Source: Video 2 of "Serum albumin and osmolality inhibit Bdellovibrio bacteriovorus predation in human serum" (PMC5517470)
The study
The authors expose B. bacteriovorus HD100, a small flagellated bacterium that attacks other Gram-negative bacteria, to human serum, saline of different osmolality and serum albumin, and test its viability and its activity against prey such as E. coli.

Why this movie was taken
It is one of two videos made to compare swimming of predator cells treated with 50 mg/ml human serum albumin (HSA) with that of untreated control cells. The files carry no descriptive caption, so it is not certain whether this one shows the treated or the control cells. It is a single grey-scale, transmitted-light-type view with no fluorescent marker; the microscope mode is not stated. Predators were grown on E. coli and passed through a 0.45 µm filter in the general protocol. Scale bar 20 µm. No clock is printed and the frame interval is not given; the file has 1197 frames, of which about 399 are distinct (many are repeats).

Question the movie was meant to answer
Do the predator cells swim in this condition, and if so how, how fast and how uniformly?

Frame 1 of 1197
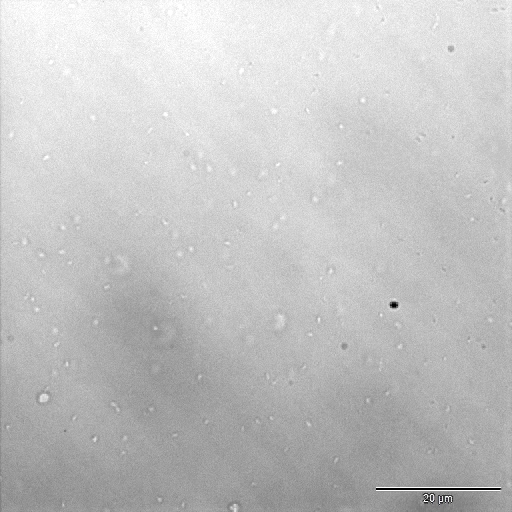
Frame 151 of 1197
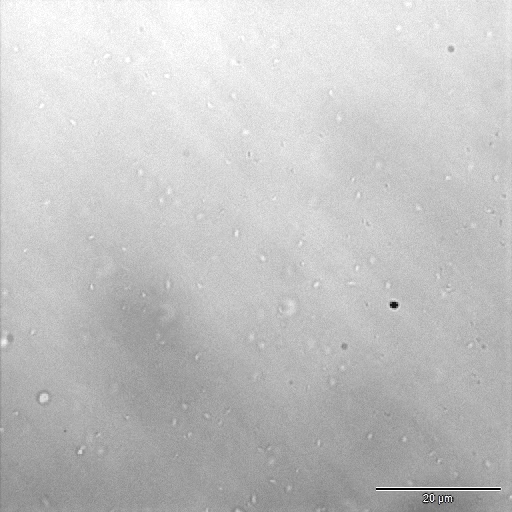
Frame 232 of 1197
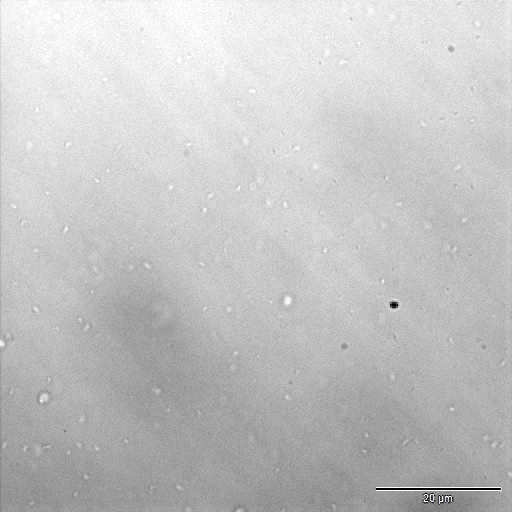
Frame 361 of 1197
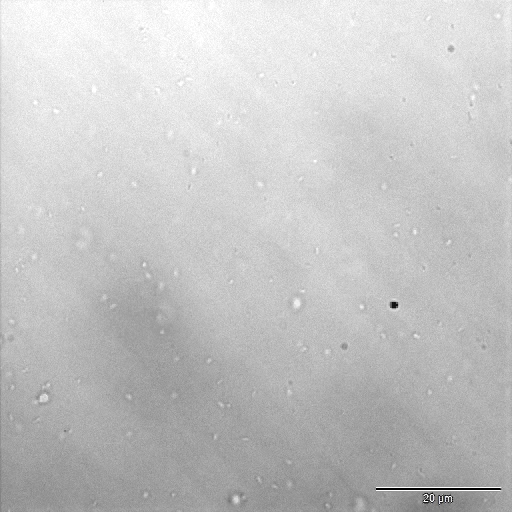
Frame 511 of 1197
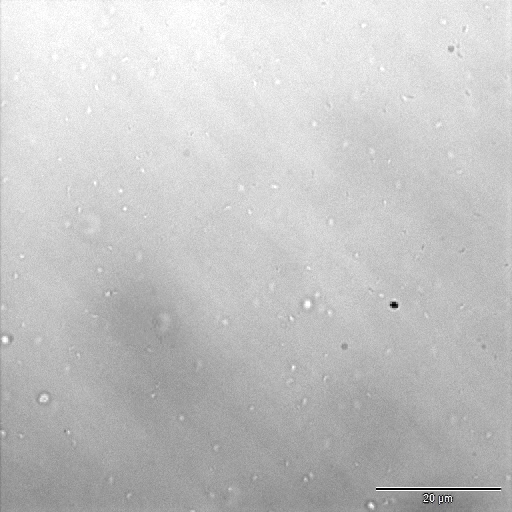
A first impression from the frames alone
A predator meets a stationary small body, which then travels with a cell on its rim and is later left behind. Seen: the body keeps its place until a small cell meets it near frame 123. The pair moves off from about 139, covers roughly 8–9 µm in all at up to about half the free-swimming step, and slows by about 183; from then on the body only wanders. Known: this gain in persistence is not expected of Brownian motion. Inference: the predator's flagellum pushed or towed a load close to its own size or larger, after the pair first stayed still for several images. That pause could be the time to break the body's bond to the glass, or to adhere firmly enough to transmit thrust. The background describes swimming only, not transport of cargo. The alternative is that the body is itself a resting cell whose own motor restarted on contact.

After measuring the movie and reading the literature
A swimming cell appears to push a small particle
In one event, a small body that had kept its place was joined by a swimming cell, travelled about six to eight micrometres with that cell behind it, and then drifted at random.

What could not be tested comes first. Cell and body carry no label, the image interval is unknown, no bead or motor control exists in the files, and this is one event. Within those limits the first reader's observation holds.

A small bright body near (95, 438) px keeps its place until about frame 135. In nine single images before frame 121 something lies within 1.6 µm of it, with no displacement. The cell seen at 123 may only pass. From 129 to 137 a neighbour is fitted in 5 of 5 images, against 0 of 12 just before.

The body then leaves: 6.2 µm net on a 6.7 µm path from 137 to 161, and 7.9 µm net from 139 to 183. Diffusion with its later mobility would almost never pass 2.9 µm. The reader's own test, ahead or behind, gives behind in 12 of 12 images from 141 to 167. As neighbouring images depend on each other, the honest test is modest: p = 0.024 for shuffled order and 0.09 for a single random orientation. So pushing is favoured over towing, not proved.

From 183 the body's steps have no common direction, and it fades out of focus, as if it had come off a surface. If each image is 40 ms, its diffusion is that of a sphere of about 1 µm, and the pair moved at 17 µm/s, near half the step of the ten free swimmers I could link.

The evidence against: from 173 to 183 the body moves 1.14 µm in 4 steps without a clear rider, more than any of 27 later windows (p = 0.007, chosen afterwards). Either contact lasted a little longer, hidden by overlap, or the body has a motor of its own. The moment of release cannot be dated, as the fit is unreliable once the body defocuses. I give the pushing account 75% and the resting cell 15%.

It does not repeat: of seven other straight runs in both movies, none has a cell behind. We do not know which movie is the treated one, so nothing follows about albumin.

The paper uses the videos only for swimming speed, and none of its four figures shows such an event. Bacteria are known to carry loads of their own size at reduced speed, and a Bdellovibrio pair driven by motile prey has been filmed. Initial reversible attachment is described in reviews. This is an understandable physical result of contact with a swimmer, of modest interest.

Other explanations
1. The body is a resting cell whose own motor started on contact (about 15%). For: body and cells look alike in focus; a pulling body with a passive cell behind would give the same order of objects; 173-183 shows 1.14 µm in 4 steps without a clear rider. Against: later mobility is that of a particle of about 1 µm at the assumed interval, and directed steps are absent from 183 to 241.
2. One cell that stood upright, tipped and swam off, its far end looking like a second object (about 5%). For: overlap at 143. Against: two blobs separate at 135, 147, 159 and 165; a single round body later.
3. Spontaneous release plus Brownian motion or flow (under 3%). Against: 6.2 µm net against 2.9 µm; the held larger body and camera dirt stay in place.
4. Tracker switching between cells (under 3%). Against: consecutive crops show one continuous bright body to 165; less certain at 167-173, where other cells pass.

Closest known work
Nearest: PMC6232129 (opened in passages). Motile Vibrio cholerae drag attached B. bacteriovorus at 29.4 µm/s on average, drag 0.12 pN. Same: predator and partner move as a pair. Differs: the prey is the engine there.
PMC4932553 (opened in passages): E. coli carry 1-2 µm liposomes at 13 µm/s against 24 µm/s unloaded. Same: load of about cell size and speed about halved. Differs: species and prepared adhesion.
PMC8397704 (opened in passages): Bacillus carries Streptomyces spores by its flagella. Differs: spore sits at the flagella.
PMC10225642 (opened in passages): review; collisions and first reversible attachment of Bdellovibrio. No cargo in the passages read.
PMC10482364 (opened in passages): review, no cargo in the passages read.
From memory, untested: early accounts of Bdellovibrio striking and moving prey. Left as new: at most, one example with the likely predator behind a small unidentified body, with its path measured.

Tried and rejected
The independent-angle p of 1e-5 is withdrawn in favour of p = 0.024 and 0.09. The automatic encounter count was mostly halos and duplicate tracks and gives no rate. Strict linking of free swimmers gave 10 in the main movie and 0 in the other, so the movies cannot be compared. Two-blob fits after 179 are unreliable because of defocus. Seven other candidate runs were rejected on viewing.

